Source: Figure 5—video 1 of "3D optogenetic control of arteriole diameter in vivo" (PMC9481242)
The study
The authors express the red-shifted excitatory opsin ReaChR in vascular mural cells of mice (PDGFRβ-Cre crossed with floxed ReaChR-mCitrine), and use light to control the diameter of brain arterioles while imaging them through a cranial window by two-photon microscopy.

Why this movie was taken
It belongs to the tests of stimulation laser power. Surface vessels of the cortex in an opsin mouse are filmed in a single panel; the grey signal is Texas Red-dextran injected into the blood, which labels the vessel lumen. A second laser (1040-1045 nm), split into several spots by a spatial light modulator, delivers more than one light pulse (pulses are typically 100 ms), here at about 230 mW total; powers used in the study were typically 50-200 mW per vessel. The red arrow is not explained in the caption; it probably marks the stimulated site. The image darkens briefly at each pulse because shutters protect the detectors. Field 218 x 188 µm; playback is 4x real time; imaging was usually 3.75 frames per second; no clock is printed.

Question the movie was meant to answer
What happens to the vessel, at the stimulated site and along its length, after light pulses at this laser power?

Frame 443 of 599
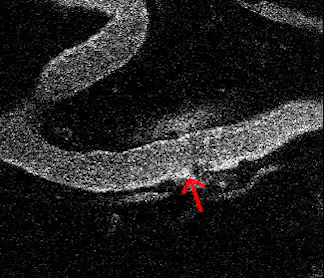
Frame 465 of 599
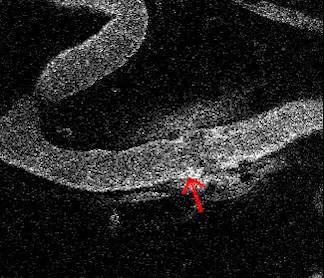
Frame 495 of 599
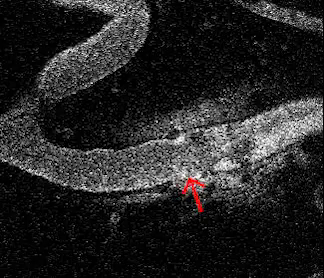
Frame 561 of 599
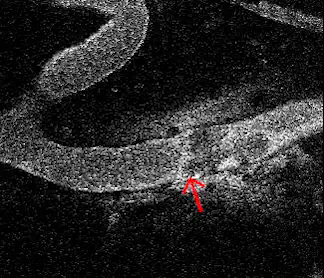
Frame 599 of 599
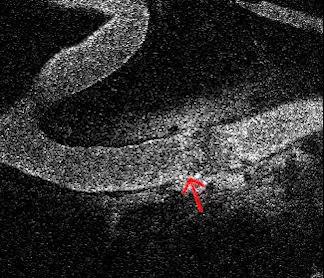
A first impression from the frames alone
Mottled blockage reorganizes into a cross-lumen dim band with brighter plasma beyond it. Seen: dim mottled content and a slanting bright front form around 495-530. The front then breaks down, and by 581-599 a dim band about 10-15 µm wide crosses the lumen near the arrow while plasma farther from the bend is uniformly bright. Inference: a porous clot may hold back red cells while plasma percolates, raising the plasma fraction beyond it; alternatively stagnant blood may separate into cells and plasma. The segment was already somewhat brighter at rest, so the contrast must be normalized. This would be in vivo plasma filtering by an early arteriolar clot, with possible loss of oxygen delivery despite apparently open plasma.

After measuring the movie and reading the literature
Clot-like band crosses arteriole, without plasma filtering
In one filmed brain arteriole that a laser pulse ruptured, clot-like dark masses joined into a band across the imaged plane, but only narrow zones beside the masses became bright, and blood farther on was renewed between images and stayed close to its earlier brightness, so the movie does not show a clot filtering out red cells.

What is missing comes first: there is no label for platelets, fibrin or red cells, no depth stack and no line scan, and the band is seen in one vessel. What the dark material is, and how blood passes it, are therefore inferred.

A second light pulse ruptures this pial arteriole. Nearly every image is stored twice, so about 28 s follow at the nominal rate. Dye escapes, and dark masses on the injured walls enlarge. By frames 572-599 they form a dim, mottled band 9-11 µm wide, about 0.77 of baseline. The band is dim and keeps its texture at 7 of 7 positions across the imaged lumen. Another dark mass, with a bright zone beside it, appears at frames 482-490 and fades at 552-568. That part of the first reader's description holds.

The claim of uniformly brighter plasma beyond does not. The far segment was bright before any pulse. Relative to an uninjured arm it ends at 1.07-1.10, no higher than after rupture and before the band. At the three central positions it is 0.94-1.06 of its baseline, while zones touching the band reach 1.33-1.42. Some results lean the other way: the far/near ratio ends 7-8% above baseline, slightly exceeded its between-pulse range while the second mass was present, and the lumen edges brightened, where wall movement interferes. Weak enrichment is not excluded.

Still blood is unlikely in the far segment. Its texture is renewed between images; an apparent persistence at frames 490-560 disappears (0.02-0.03) once a fixed cross-lumen profile is removed. A shadow is less likely but not excluded. Leak and band brightness are anticorrelated (r = -0.70) and the leak peaks about 7 µm away, yet an equally bright leak next to it accompanies a brightening lumen.

The best account, about 75%, is growing and partly embolising thrombus, with cell-poor plasma in sheltered pockets and whole blood still reaching the far lumen by a route outside the plane. The bright zone on the near face does not fit a simple wake.

In other movies, 0 of 4 show a band, but only 1 of 4 leaks; there, masses grow at 2 of 2 breached walls without joining. The paper reports damage and leakage; keyword searches and five opened figures show no clot or band. The nearest opened work, PMC3197572, proposed an early clot porous to plasma in a ruptured wall, in vessels that kept flowing. This is a new example of a known process; filtering of the blood beyond is not supported.

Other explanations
1. Porous clot filters red cells and enriches plasma far beyond (as proposed): about 7%. For: the band is closed in plane, bright zones touch it, and a far/near rise of 7-8% is possible. Against: the inner far lumen does not approach the 1.33-1.42x of the pockets. Limited percolation into the pockets is not excluded.

2. Stagnant blood separating into cells and plasma: about 3% for the far segment. For: far lag-1 correlation was raised, 0.18-0.29, at frames 490-560. Against: after removing the fixed cross-lumen profile it is 0.02-0.03, as at baseline. Stasis inside the pockets remains possible.

3. Shadow from leaked dye or blood above: about 10%. For: leak brightness and band brightness are anticorrelated in time (r = -0.70), and the leak peaks at 93 µm, about 7 µm from the band centre. Against: beside it, at 82-90 µm, an equally bright leak (98 against 96) goes with a brightening lumen (r = +0.32); most leak brightness over the band was reached by frames 438-470, before most dimming; persistent mottling fits a mass in the lumen. Unlabelled blood above cannot be tested in one plane.

4. Display, drift or focus: about 5%. The black-level step precedes the band and drift is under 1 px. A small focus contribution to the 7-8% is possible.

5. Vessel constriction making the band: unlikely; the outline stays wide on both sides.

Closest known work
Nearest: PMC3197572 (opened by keyword), laser rupture of mouse cortical penetrating arterioles with Texas Red-dextran. Same: rupture, dye escape, clotting at the wall, and a suggestion that the early clot lets plasma but not red cells through. Differs: that passage is outward through the wall, and all target vessels kept flowing with no obstructing luminal clot.

PMC9198651 (opened by keyword): laser thrombosis in 30-50 µm mouse cortical arterioles under two-photon imaging with Texas Red-dextran. Same: luminal thrombus with reduced flow by line scan. Differs: the passages read report 60 min onward, not the first seconds.

PMC10771506 (opened by keyword): laser-injury clots in mice with modelled flow, growth and embolization. Differs: no plasma-dye pockets or brain arteriole in the passages read.

PMC8445961 (abstract only): platelet aggregates in jugular puncture wounds.

Left as new: only the seconds-scale joining of wall masses into an in-plane band with bright pockets on both faces, in one vessel.

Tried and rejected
Raw brightness: rejected because of the black-level step at pulse 2. Adding 5 or 10 units for clipping changes the late far/near rise only from 8.1% to 7.2%. Uninjured arm and capillary as persistence controls: both boxes include fixed edges, so the wall-adherent mass was used. Pixel-scale fluctuation to count red cells: dominated by noise, weak support only. Nine literature searches returned no plasma-only arteriole segment beyond a fresh clot; they cover titles and abstracts of open papers only. An earlier draft put the leak 14 µm from the band and called the far/near ratio fully within its earlier range; rechecking gives about 7 µm, and a ratio partly above that range.

